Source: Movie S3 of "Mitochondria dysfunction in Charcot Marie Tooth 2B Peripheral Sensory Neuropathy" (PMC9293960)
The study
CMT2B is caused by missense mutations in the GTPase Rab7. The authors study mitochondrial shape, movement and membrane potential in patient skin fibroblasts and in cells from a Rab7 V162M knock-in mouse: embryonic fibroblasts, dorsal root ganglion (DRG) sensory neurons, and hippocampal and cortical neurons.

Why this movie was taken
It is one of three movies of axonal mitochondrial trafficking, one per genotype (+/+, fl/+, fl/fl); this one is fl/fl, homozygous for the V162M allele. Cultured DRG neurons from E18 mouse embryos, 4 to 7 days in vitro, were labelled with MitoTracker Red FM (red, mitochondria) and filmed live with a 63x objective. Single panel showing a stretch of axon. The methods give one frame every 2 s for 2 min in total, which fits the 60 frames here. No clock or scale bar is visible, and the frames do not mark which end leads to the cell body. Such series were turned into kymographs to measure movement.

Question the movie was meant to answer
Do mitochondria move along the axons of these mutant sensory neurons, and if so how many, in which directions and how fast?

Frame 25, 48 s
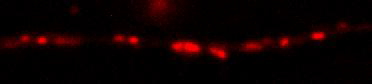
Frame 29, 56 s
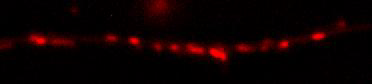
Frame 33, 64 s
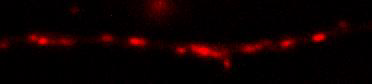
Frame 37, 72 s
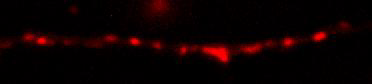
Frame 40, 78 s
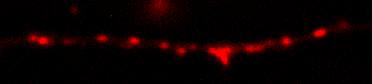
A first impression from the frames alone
A junction-like site gains mitochondria within two minutes and holds a three-armed mass. Seen: a small punctum at this site is replaced by a thick body by 56 s, a wedge by 70-72 s and a three-armed mass at 76-78 s and again at 108-118 s. Mitochondria come in from the former cluster and, earlier, as a streak from the far side, yet little leaves for good. The arms point along both directions of the axon and into the side path. Known: mitochondria are often enriched at axon branch points. Inference: the site captures arrivals faster than it releases them, probably through anchoring or opposing motor paths at a junction. Saturation, stacking or locally brighter dye could exaggerate the gain, and a crossing neurite could mimic a branch.

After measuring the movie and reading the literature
Mitochondria crowd into a probable axon branch
At one site in one filmed nerve fibre from a mouse with a neuropathy mutation, mitochondria already lying within a few micrometres drew together at what is probably a branch point, raising the signal there about 2.6-fold in two minutes, although much of the first delivery backed out before a second one stayed.

What cannot be tested comes first: there is no axon fill, no marker of tracks or tethers, and only one such site, in one fl/fl axon. Branch identity is therefore inferred, and retention and genotype effects are open.

Mitochondria commonly rest at axon branch points (review). Here one is seen gaining them. At the dip in mid-axon the signal rises 2.6-fold with no bleaching correction, and still 1.65-fold when every pixel is capped at 60 grey levels. Bright area grows about threefold while static objects fade. Of 11 side-by-side windows along this axon, only this one gained more than 8 points of the total; none did in either control.

The source is local. Widen the window to about 9 um and the gain disappears (ratio 1.00): mitochondria already there drew together. Changes at the site mirror those of the left neighbour (-0.74). Between frames 26 and 40 the site gained 45 units as the left lost 39. The accounts do not close exactly: at the fading rate of the out-of-focus blob the axon total would rise, so that correction is too strong or clipping hides early signal.

Nor is entry one-way. Of two filling episodes, the first was largely reversed: from frame 19 to 26 the site fell from 70 to 39 as the left cluster refilled. The second held for about 40 s. Persistence alone means little, since a stretch of the unbranched wild-type axon kept a large share just as long. The left cluster, similar in brightness, emptied.

A fork is likely. A faint dyed path leaves downward, nothing continues above, one small body goes in and returns, and the mass takes three arms at frames 38-40 and 55-60, though it is compact at 51. An attached second neurite remains possible.

Chance gathering, a jam and anchoring all fit. I rank chance gathering first, since the site was picked after it had filled. No mover was seen crossing it, but few came near.

The controls show no branch, so 0 of 2 is not evidence about Rab7.

The paper does not report this. Fig. 4a fl/fl is about frame 13 of this movie, before most of the filling; Fig. 5 gives speed, direction and fraction moving. The nearest paper opened shows stalled mitochondria at branch points of motor axons; pausing at sensory branch junctions has been proposed. What is left is one measured example of such a group forming from its near neighbours.

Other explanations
First two rows are rivals on structure (sum with the branch to 1); the rest are causes, given separately.
Structure: (1) second neurite running alongside and leaving, or crossing, with stacked mitochondria: about 25 %. For: no fill, frame ends just below. Against: no continuation above; continuous bodies bend into the path. (2) short protrusion or bend in an unbranched axon: about 10 %. For: path visible for only about 2 um. Against: faint dye reaches towards the frame edge.
Cause of the crowding: (a) chance gathering of restless short mitochondria, about 45 %. For: backflow, left cluster rose then emptied (a check shares 12 to 22 to 7 %), n = 1. Against: 1 of 11 windows here and none in the controls gained this much, but the windows are few and the site was chosen after seeing it. (b) Jam of opposing movers, about 25 %. For: entry from both sides. Against: too few movers reach the site; non-crossing was judged by eye. (c) Anchoring or track switching at a branch, about 25 %. For: literature. Against: early release, no marker. (d) Saturation, focus, brighter dye: under 5 %, against it the clipping test and wide-window null.
Rab7 V162M effect: cannot tell.

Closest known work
Nearest: PMC6134038 (opened): motor-axon time-lapse and kymographs with mitochondria stalled at axonal branch points. Same: MitoTracker, branch points, stalling. Differs: motor neurons, static state rather than filling. Left as new: one record of how such a mass can form, from near neighbours and after a reversal.
PMC8440873 (review, opened): mitochondria stall and are enriched at branch points.
PMC6133550 (opened): embryonic sensory neurons; proposes that MAP7 at branch junctions pauses organelles and aids track switching; not a record of mitochondria filling a branch.
PMC10958033 (opened): mitochondria recruited to branch-associated boutons in cortical axons; different neuron.
PMC13131547 (preprint, opened): model of jams of short, deformable mitochondria; simulation, no fork.
PMC6887118 (abstract only): NGF-induced mitochondrial fission and branching in sensory axons.
Spillane 2013 and Courchet 2013, cited by these papers, were not opened.

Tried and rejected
Saturation (clipping); whole-field brightening; repeated frames; one-way capture (backflow); a strict mass balance (does not close at the measured fading rate); long-range import as the main source (80-px window unchanged); persistence as proof of retention (a wild-type window persists as long); arm count by solidity (too coarse); control movies as a genotype test (no branch).

